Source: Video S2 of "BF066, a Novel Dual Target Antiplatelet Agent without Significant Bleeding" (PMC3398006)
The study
The authors test BF066, an adenosine derivative and candidate antiplatelet compound, on human platelets in vitro and on clotting and bleeding in mice.

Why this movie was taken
It is the BF066-treated case in a ferric chloride (FeCl3) arterial injury test; companion movies show an untreated mouse and a clopidogrel-treated mouse. An anaesthetised C57BL/6 mouse received one intravenous dose of BF066 (29 mg/kg) 30 min before injury, and was injected with mouse platelets labelled with calcein (green). A mesenteric arteriole (70–100 µm diameter chosen) was exposed and filmed by confocal intravital microscopy (10× objective). By the methods, filming ran 1 min, paper soaked in 10% FeCl3 was laid on the vessel for 1 min, then recording resumed for up to 20 min; the moment of injury is not marked in the two frames seen. Single panel. Printed clock runs from 2:58:37 to 3:14:34 (about 16 min). Scale bar 250 µm. No label says which band in the frame is the arteriole.

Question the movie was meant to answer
What do the labelled platelets do in the arteriole over time after FeCl3 injury in a mouse given BF066?

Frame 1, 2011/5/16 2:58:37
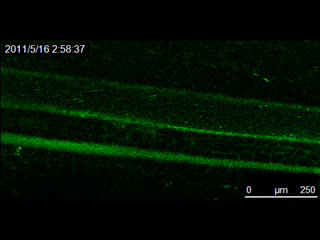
A mesenteric artery and vein normally run side by side through thin connective tissue, and platelets circulate through them at rest, held quiet by endothelial nitric oxide and prostacyclin. In FeCl3 models, oxidative injury damages the endothelium and alters red cells and plasma proteins. Platelets then adhere through von Willebrand factor and collagen, release ADP and thromboxane that recruit more platelets, and crosslink through αIIbβ3 and fibrinogen into a thrombus, which thrombin and fibrin stabilise. The test is whether BF066, already circulating, weakens that amplification; as an adenosine derivative it may block an ADP receptor or raise platelet cAMP, but this movie cannot tell which.

At this moment blood appears to be flowing without a thrombus, probably before injury. The wider channel, roughly 100 µm across, is bounded by two fluorescent margins, and its dim lumen holds only scattered specks and short streaks, as expected of single calcein-labelled platelets moving during the scan. No platelet mass fills it. One brighter patch on its lower margin could be a few adherent platelets or simply wall signal. The uniform bright band beside it may be a second vessel or vessel wall; its evenness argues against a focal clot. The wide channel's size fits the chosen arteriole, but a single frame cannot separate it from a venule.

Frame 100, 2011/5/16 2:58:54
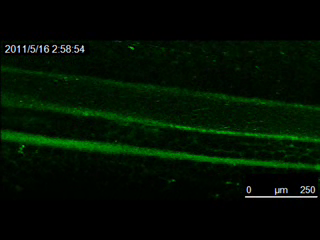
Blood is still flowing, and platelets are passing through without building a thrombus. Over these 17 seconds the labelled specks and streaks in the wide channel keep changing position, so most are circulating cells carried past too quickly to follow. Some appear beside the lower margin but do not accumulate there; flowing red cells normally push platelets toward the wall, so near-wall passage alone does not show activation.

The brighter patch on that margin persists without growing, so it could be wall signal or a few stably attached platelets, but not an expanding aggregate. Changing streaks also appear beyond the upper margin, which suggests a second perfused vessel there, perhaps the paired vein. The mesh between the lower margin and the bright band stays put, as tissue would.

This is probably still the pre-injury baseline, so the lack of thrombus cannot yet be credited to BF066.

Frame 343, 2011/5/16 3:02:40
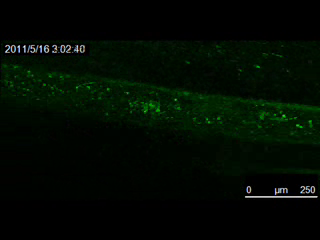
Platelets are now probably sticking to the injured wall of the wide channel. Where the baseline lumen held faint, passing specks, it now holds many brighter, rounder spots along its length, including a loose cluster roughly 100 µm long. A "baseline" caption appears before recording stops at 2:59:36, and about three minutes then go unfilmed, so FeCl3 was probably applied in that gap and the first attachments went unseen. Spots scattered across the vessel's width suggest platelets on the wall facing the objective, though one frame cannot prove they are stationary.

No aggregate fills the channel, and a few streaks suggest that blood still flows. Early adhesion through von Willebrand factor and collagen depends less on ADP than later growth does, so BF066 may leave it largely intact. In the companion untreated mouse, scattered deposits also dot the vessel when filming resumes, denser and larger than here, so early adhesion occurs with or without the drug.

The lower margin and neighbouring band have nearly vanished, more likely from a focus shift or iron absorbing light than from tissue loss. This response supports the wide channel as the target vessel.

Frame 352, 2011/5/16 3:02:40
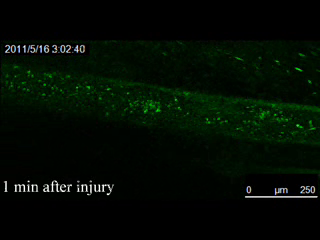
Many of the platelets are now firmly attached to the injured vessel. The loose central cluster and several single spots along the channel hold their places between the frames, while others appear or vanish, as platelets in flow or in brief contact would. Blood flow past them would carry off unattached cells, so the fixed spots support the adhesion suggested earlier. The "1 min after injury" caption supports FeCl3 exposure during the recording gap.

Fine spots look more numerous toward the scale-bar end, around a second loose group, but sharper imaging could contribute. The clock is unchanged although the images differ, so no rate can be taken from them.

Adherent platelets remain mostly separate, and no solid mass narrows the lumen. This fits early attachment, probably through GPIb–von Willebrand factor and collagen receptors, before much αIIbβ3-dependent aggregation. BF066 may be limiting that step, but one minute is too early to tell. Changing streaks beyond the upper margin indicate continued flow in the neighbouring vessel.

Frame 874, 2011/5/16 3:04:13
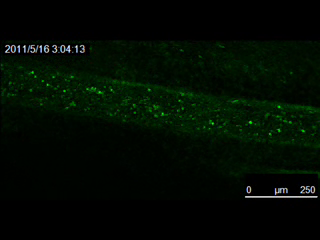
Platelets keep attaching to the injured wall, but more are lost than gained, so no thrombus has grown over these 93 seconds. Toward the scale-bar end attached spots fall from about 17 to 12 and the area of bright platelets shrinks by more than half; the central cluster lasts for most of the interval, then thins. Only the opposite end gains. The background in the lumen dims far less, so bleaching does not explain the loss.

Some bonds are firm. One bright spot near the scale-bar end arrives early and holds its place for more than a minute, as do two others nearer the lower margin. Toward the opposite end a short row of platelets gathers near the upper margin and a small clump settles near the lower one, yet neither expands steadily.

Shear probably strips away weakly held platelets. This is expected when GPIb and collagen receptors capture platelets but ADP- and αIIbβ3-dependent bonding stays weak, and BF066 could cause that. Early shedding is not specific to the drug, however: in the companion untreated mouse bright coverage also drops by about a third in the first two minutes. The lumen remains unobstructed, and intermittent streaks show continued flow in the neighbouring vessel.

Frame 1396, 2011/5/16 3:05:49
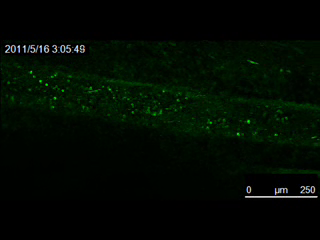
Platelets remain anchored at scattered sites on the injured wall, but the scale-bar end goes on losing cells, and roughly four to five minutes after injury no thrombus has grown. The bright spot there holds its place throughout these 96 seconds without clearly enlarging, while two other bright spots that had been fixed beside it for a minute or more are lost and the area of bright platelets around it about halves again. Several separate platelets at the opposite end of the vessel, near the upper margin, stay put.

Other contacts are also brief: the short row beside the upper margin noted earlier disperses, while a few new spots appear near the lower margin toward the scale-bar end. The central group persists as a loose patch, and near the end some of its platelets line up in a curved row on its lower side.

Firm adhesion at some sites without growth suggests weak recruitment by ADP and thromboxane, or too little αIIbβ3 bridging, as BF066 might cause. Unlabelled platelets could add unseen mass, but short streaks inside the channel show that blood still flows.

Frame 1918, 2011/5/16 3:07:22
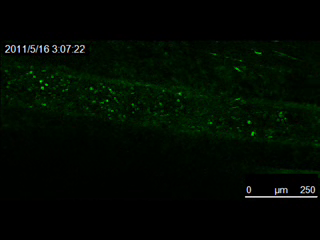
Platelets continue to anchor singly, and a small aggregate that does form fails to hold, so the injured vessel still has no growing thrombus nearly six minutes after injury. In the central patch, a compact clump brightens on the curved row of platelets, lasts about 30 seconds and then fades into separate spots, leaving the patch sparse. Platelets there probably detached under shear, although a focus shift could contribute.

Elsewhere, the long-lived spot near the scale-bar end stays in place without enlarging, now for more than four minutes. The loose group of a few platelets beside it also persists, gaining a brighter member for part of the interval but not compacting. Next to that group a patch of the lumen is losing its diffuse glow faster than its surroundings. Unlabelled material such as red cells, fibrin or unlabelled platelets may be collecting on the wall there, though iron shading is an alternative.

Stable single cells alongside short-lived clumps suggest that platelet–wall bonds outlast platelet–platelet bonds, as expected if ADP-driven αIIbβ3 activation is weak. By 5.5 minutes the companion untreated mouse already had several thrombi over 30 µm. BF066 could account for the difference, but so could milder injury in this animal. Streaks inside the channel and beyond its upper margin show that both vessels remain perfused.

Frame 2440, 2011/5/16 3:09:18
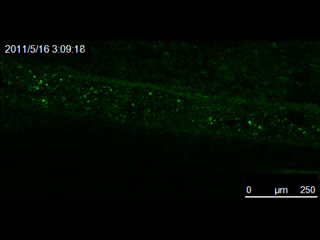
Platelets now form one small, lasting group on the injured wall, but about seven and a half minutes after injury this recruitment still has not become a growing thrombus. Between the centre and the scale-bar end, attached platelets gain one or two close neighbours, and the group holds for about a minute without enlarging further. A clump near the lower margin at the opposite end has lasted about 30 seconds, too briefly to call stable.

The long-lived spot is still anchored after six minutes or more. Bright neighbours repeatedly appear around it at different positions and are soon gone, so platelets probably reach and touch the site but rarely bond there. The loose group beside it loses its bright member during a break in filming (3:07:36–3:08:02), but its fainter cells stay. Beside them the dark patch in the lumen is now plain, roughly 60 by 40 µm; neither diffuse glow nor passing platelets show there, so unlabelled material probably sits on the wall, though shading by iron could look similar.

The small lasting group softens the earlier reading: platelet–platelet bonding may be possible but not self-amplifying, consistent with BF066 damping ADP-driven recruitment, or with mild injury. Elsewhere the lumen stays open, with moving streaks showing flow.

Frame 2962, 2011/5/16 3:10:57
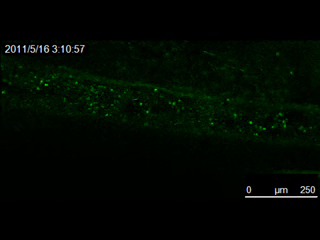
Platelets are still assembling into small clumps and losing them again, so about nine minutes after injury the vessel has no growing thrombus. Near the scale-bar end, a compact clump of several platelets builds on the wall, holds for 30 to 45 seconds, then breaks up. As it disperses, a loose string of platelets gathers close by and is still present, too young to call stable. At the opposite end, near the upper margin, platelets crowd around anchored cells into a group about 50 µm across, which thins back toward its founders within a minute.

The small group called lasting in the previous note sheds its added neighbours but keeps two dimmer cells in place, while the clump near the lower margin at the opposite end is gone. The long-lived spot remains anchored, with three or so companions beside it that persist but do not compact.

Recruitment therefore still works, but cohesion fails while wall attachment lasts. Platelets may be activated only briefly: continuous P2Y12 signalling is needed to keep αIIbβ3 active, and blocking it makes thrombi shed more platelets (PMC2853564). BF066 could act that way, but this movie cannot show it, and mild injury is possible. Streaks in the open lumen and the neighbouring vessel show continued flow.

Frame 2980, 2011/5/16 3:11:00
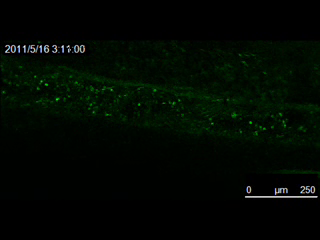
The vessel holds two platelet populations, one anchored and one in transit, and these three seconds separate them well because flow should carry a free platelet away almost at once. The long-lived spot, the loose string near the scale-bar end, a close pair on the lower side of the patch toward the opposite end, and several single cells near the upper margin all keep their places, so they are bound to the wall or to each other.

Many finer specks among them change from view to view, and short streaks cross the lumen, as expected of platelets passing the bound cells without being captured. A bright spot appears toward the opposite end only at the close, while one near the middle is lost; either may be brief contact.

No clump grows, though three seconds is too short to judge cohesion or BF066's effect. Streaks beyond the upper margin show the neighbouring vessel is still perfused.

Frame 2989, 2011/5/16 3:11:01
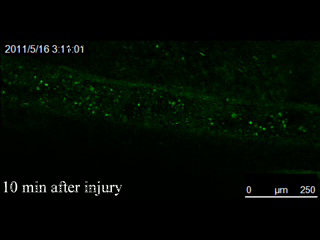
Over this single second, the anchored platelets stay bound while the cells around them are replaced, and no thrombus forms. The long-lived spot, the string near the scale-bar end, a small central group and the close pair near the lower margin all keep their places, as do three neighbouring cells in the patch beside that pair. The bright spot that had just appeared toward the opposite end is already gone, so it was a passing cell or a very brief contact rather than new adhesion. Fresh specks in the patch may prove equally short-lived.

The "10 min after injury" caption places this roughly where earlier timing did. By this stage the wall still captures single platelets, but they have not built an occlusive mass. That fits weak ADP-driven, αIIbβ3-dependent growth under BF066, though mild injury remains possible without the untreated movie. Streaks beyond the upper margin have changed completely, so the neighbouring vessel is still perfused.

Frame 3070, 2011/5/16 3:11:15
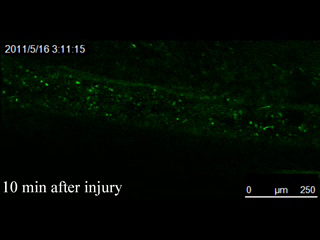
Anchored platelets stay bound through these 14 seconds, but the loosest grouping comes apart, so attachment to the wall again outlasts attachment between platelets. The long-lived spot, its close neighbours near the lower margin and the close pair toward the opposite end all hold their places. The string of platelets near the scale-bar end, too young to judge earlier, loses its lower members one after another and leaves only faint cells; shear probably stripped them, though a slight focus change could dim some. The small central group also thins.

Recruitment has not stopped: a diffuse patch beside the long-lived spot gains a faint neighbour in the last few seconds, and a single bright platelet near the upper margin toward the opposite end remains in place for most of the interval. Neither builds a mass.

Two bright streaks at the close, one crossing the anchored cells, are probably platelets carried past without capture, showing that the lumen still conducts blood. Weak αIIbβ3 bridging under BF066 remains plausible but unproven here.

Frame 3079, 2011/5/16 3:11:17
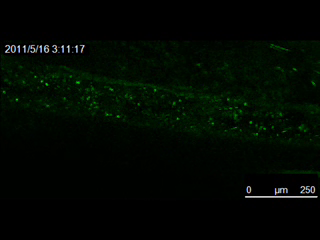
The injured vessel shows no net change over these two seconds: bound platelets stay bound, and blood keeps moving past them. The long-lived spot, the close pair toward the opposite end and the single cells near the upper margin all hold their places. Both bright streaks seen at the close of the last interval are gone, which supports reading them as platelets swept past without capture, and shorter streaks now cross the lumen elsewhere.

One platelet near the upper margin toward the scale-bar end stays for about a second, and another appears beside the close pair only at the end. Either could be new capture or another brief contact. So wall capture may continue, but this interval is too short to test cohesion or BF066's effect.

The platelet-bearing channel measures about 115–125 µm between the crests of its two walls, leaving a lumen of roughly 90–100 µm, so its size still fits the chosen arteriole.

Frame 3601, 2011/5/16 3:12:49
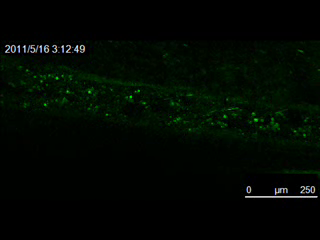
Platelets are now clustering more at the scale-bar end, the clearest local growth so far, but 11 to 12 minutes after injury the clusters stay small and blood still passes. About halfway through these 92 seconds a bright spot attaches some 80 µm beyond the long-lived one. Over the last 30 seconds or so neighbours gather below it into a compact group roughly 30 µm across. The long-lived spot dims but stays, and gains a bright neighbour. Attached spots at this end rise from about 13 to 21.

Along the lower margin nearer the centre, another group holds for about 45 seconds, then loosens into a string. The close pair toward the opposite end loses a member, while two bright spots toward the centre are new.

The dark patch at the scale-bar end persists, similar ones have deepened near the centre, and attached platelets ring them, as if gathering at the edges of unlabelled deposits.

Platelet–platelet bonding is therefore not absent. ADP-driven αIIbβ3 activation may be damped rather than abolished by BF066, leaving shear to limit growth. Many bright spots look wider than a single mouse platelet, so some I called single cells may be microaggregates, though blur could also enlarge them. Streaks crossing the lumen show continued flow.

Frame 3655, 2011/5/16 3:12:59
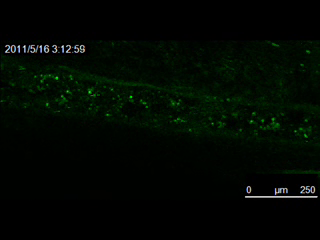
Platelet clusters at the scale-bar end hold together over these 10 seconds without growing, while some strongly attached cells elsewhere let go. The compact group keeps its size, and looser groups further along and on the lower margin also persist. By contrast, one bright spot between these groups stays fixed for about six seconds, then is gone within three. One of the two recently attached spots toward the centre is also lost. Their neighbours stay sharp, so detachment under shear is more likely than defocus. The brightest spot beside the compact group fades too, leaving a dimmer neighbour or slipping about 15 µm; I cannot tell which.

Here a cluster outlasts single attachments, which weakens my earlier rule that wall bonds outlast platelet–platelet bonds. Both are probably reversible, as expected if αIIbβ3 activation is not sustained and little fibrin anchors the cells. BF066 could cause that, but so could mild injury. The streaks crossing the lumen at the start vanish within two seconds, consistent with continuing flow.

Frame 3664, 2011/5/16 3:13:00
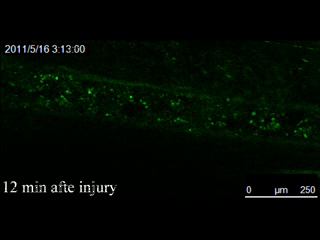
The platelet clusters stay bound over this single second while blood moves past them, so the injured vessel shows no net thrombus growth. The compact group and its looser neighbour at the scale-bar end, the string on the lower margin nearer the centre, and the remaining bright spot toward the centre all keep their places. A bright spot near the lower margin toward the opposite end fades to a faint trace, and another appears beside the string. Each could be a platelet letting go or arriving, but neither has been followed long enough to call. Streaks beyond the upper margin are replaced, as expected if the neighbouring vessel is still perfused.

The "12 min after injury" caption, like the 10 min one, puts injury near 3:01:00, while the 1 min caption puts it near 3:01:40, so times after injury are uncertain by up to about 40 seconds. By this stage platelets have formed small aggregates without occluding the lumen, which fits damped αIIbβ3-dependent growth under BF066, but also mild injury. At its own 12 minutes the companion untreated vessel was filled by a solid thrombus.

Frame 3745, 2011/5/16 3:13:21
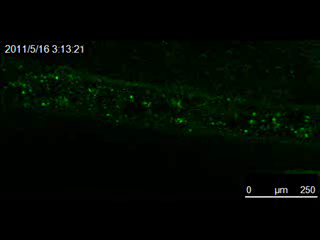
Platelets keep rearranging into small groups on the injured wall without building a thrombus, about 12 minutes after injury. On the lower margin nearer the centre, the string tightens around a brighter core that recurs through most of these 21 seconds, while an outlying cell at its edge is gone by the end. At the scale-bar end, the outermost group holds, but the compact group beside it looks looser and more open, so local gain at one site is offset by probable loss at another. The final view is softer, which could exaggerate that loosening.

Toward the opposite end, a platelet or microaggregate newly appears near the lower margin and holds for the last several seconds, while a neighbour on that margin stays bound throughout. The wall can therefore still capture platelets, and limited spread of αIIbβ3 bonding, from BF066 or mild injury, remains the likelier brake. Transient streaks crossing the lumen near the centre show that it still conducts blood.

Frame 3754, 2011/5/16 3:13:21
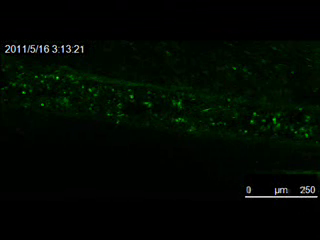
The anchored platelets stay bound and no thrombus grows, over an interval too short to move the printed clock. The groups at the scale-bar end, the single cells beside them and a short row of fainter cells on the lower margin all keep their places, as wall-attached platelets would in flowing blood.

The bright core of the string nearer the centre, which had stayed in place for more than ten seconds, now dims into a row of separate cells. Platelets have probably left it or spread apart, another small clump that holds briefly and then loosens, though the softer view just before makes the exact moment uncertain. Just beyond it, a single cell gives way to a faint, wider patch, perhaps a brief contact.

The long streak crossing the lumen is replaced by a shorter one, and bright spots newly appear beyond the upper margin, consistent with platelets moving through both vessels. Nothing here tests BF066's effect further.

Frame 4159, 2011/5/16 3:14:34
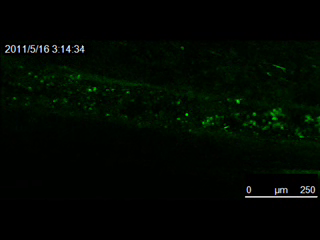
Platelets are now building a sustained aggregate at the scale-bar end, the steadiest growth so far. Over these 73 seconds, neighbours join around a bright anchored spot until the group spans roughly 50 µm, about half the lumen's width. A second group beside it consolidates, while loose cells below thin out. Another cluster near the lower margin closer to the centre gathers steadily over the last half minute, still too recent to call stable. A group nearer the centre, by contrast, tightens for some 20 seconds and then loses most of its cells.

My earlier emphasis on failed cohesion was therefore too strong: αIIbβ3 bridging can spread locally, perhaps slowed rather than prevented by BF066. Toward the opposite end, platelets look sparser, and a bright spot held for over 30 seconds is lost. Uneven injury or shear could explain this contrast, though a tilted focus may exaggerate it. The dark, unlabelled patches persist beside the growing groups.

Streaks in the lumen show continuing flow, so 13 to 13.5 minutes after injury the visible vessel has not occluded, whereas the companion untreated vessel was largely filled by 8 minutes. The recording ends here, leaving later occlusion unknown, and one animal per movie cannot credit BF066.

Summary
Damaged endothelium normally captures platelets through von Willebrand factor and collagen. ADP and thromboxane then recruit more, αIIbβ3 links them, and thrombin and fibrin stabilise the thrombus.

Before injury (2:58:37–2:59:36), labelled platelets passed through the wide channel without accumulating. Injury fell in the recording gap, between 3:01:00 and 3:01:40 by the captions. By 3:02:40, platelets dotted the channel, and many held their places.

From 3:02:40 to about 3:05:30 more platelets were lost than gained, most clearly at the scale-bar end, where attached spots fell from about 17 to 9 or fewer. Until about 3:11 clumps formed and usually broke up within a minute, while eight to ten wall sites kept a platelet from the first minute of post-injury filming to the end. Wall adhesion was therefore durable while aggregates failed to grow, probably because αIIbβ3 bonding was weak or reversible under shear.

From about 3:12 groups became more durable near the scale-bar end. By 3:14:34 one aggregate was about 50 µm across, half the lumen's width, with others beside it. Streaks still crossed the lumen, so the visible vessel had not occluded about 13 minutes after injury.

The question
In this BF066-treated mouse, labelled platelets adhered soon after injury; some stayed for the whole recording, others exchanged as single cells and short-lived clumps. They built sustained local aggregates only late, without visible occlusion.

The companion untreated mouse began in a similar way, with scattered deposits that thinned at first, though its deposits were denser. It then built thrombi over 30 µm by 5.5 minutes, was largely filled by about 8, and stayed blocked at 12. The difference lies mainly in growth, not first attachment. In the clopidogrel-treated mouse very few platelets attached and no thrombus grew.

The movie answers what platelets did fairly clearly: 2:58:37 shows baseline, 3:05:49 and 3:11:00 scattered adhesion, 3:12:59 clustering, and 3:14:34 the largest aggregates. It cannot show that BF066 caused the limited growth: each movie is one animal, and injury strength and labelling may differ. Recording ends before the planned 20 minutes, the first attachments are missing, short stretches were not filmed, unlabelled platelets are unseen, and the vessel's identity as the arteriole is inferred.

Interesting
1. Late growth is one-sided. Aggregates enlarge at the scale-bar end while platelets thin toward the opposite end. Uneven FeCl3 injury, local shear or upstream agonist release could explain this. I am fairly sure of the pattern, though tilted focus may exaggerate it. Z-stacks, flow mapping and endothelial-damage staining would test it.

2. Early clumps dissolve but later ones hold. Thrombin and fibrin may slowly stabilise them despite BF066, or drug effect may be falling. I am moderately sure of the shift, from one vessel, and unsure of the cause. Labelled anti-fibrin, a P-selectin marker, a thrombin inhibitor and repeat plasma drug measurements would separate these.

3. Dark patches up to about 60 µm long develop inside the lumen from about 3:06, first at the scale-bar end and then near the centre. Neither diffuse glow nor passing platelets show in them, and labelled platelets ring them. They may be unlabelled red cells, fibrin or platelets on the wall, so labelled area may understate the deposit. I am confident they appear and unsure what they are; shading by iron is an alternative. Labelling red cells, fibrin and all platelets (CD41), with transmitted light, would tell.

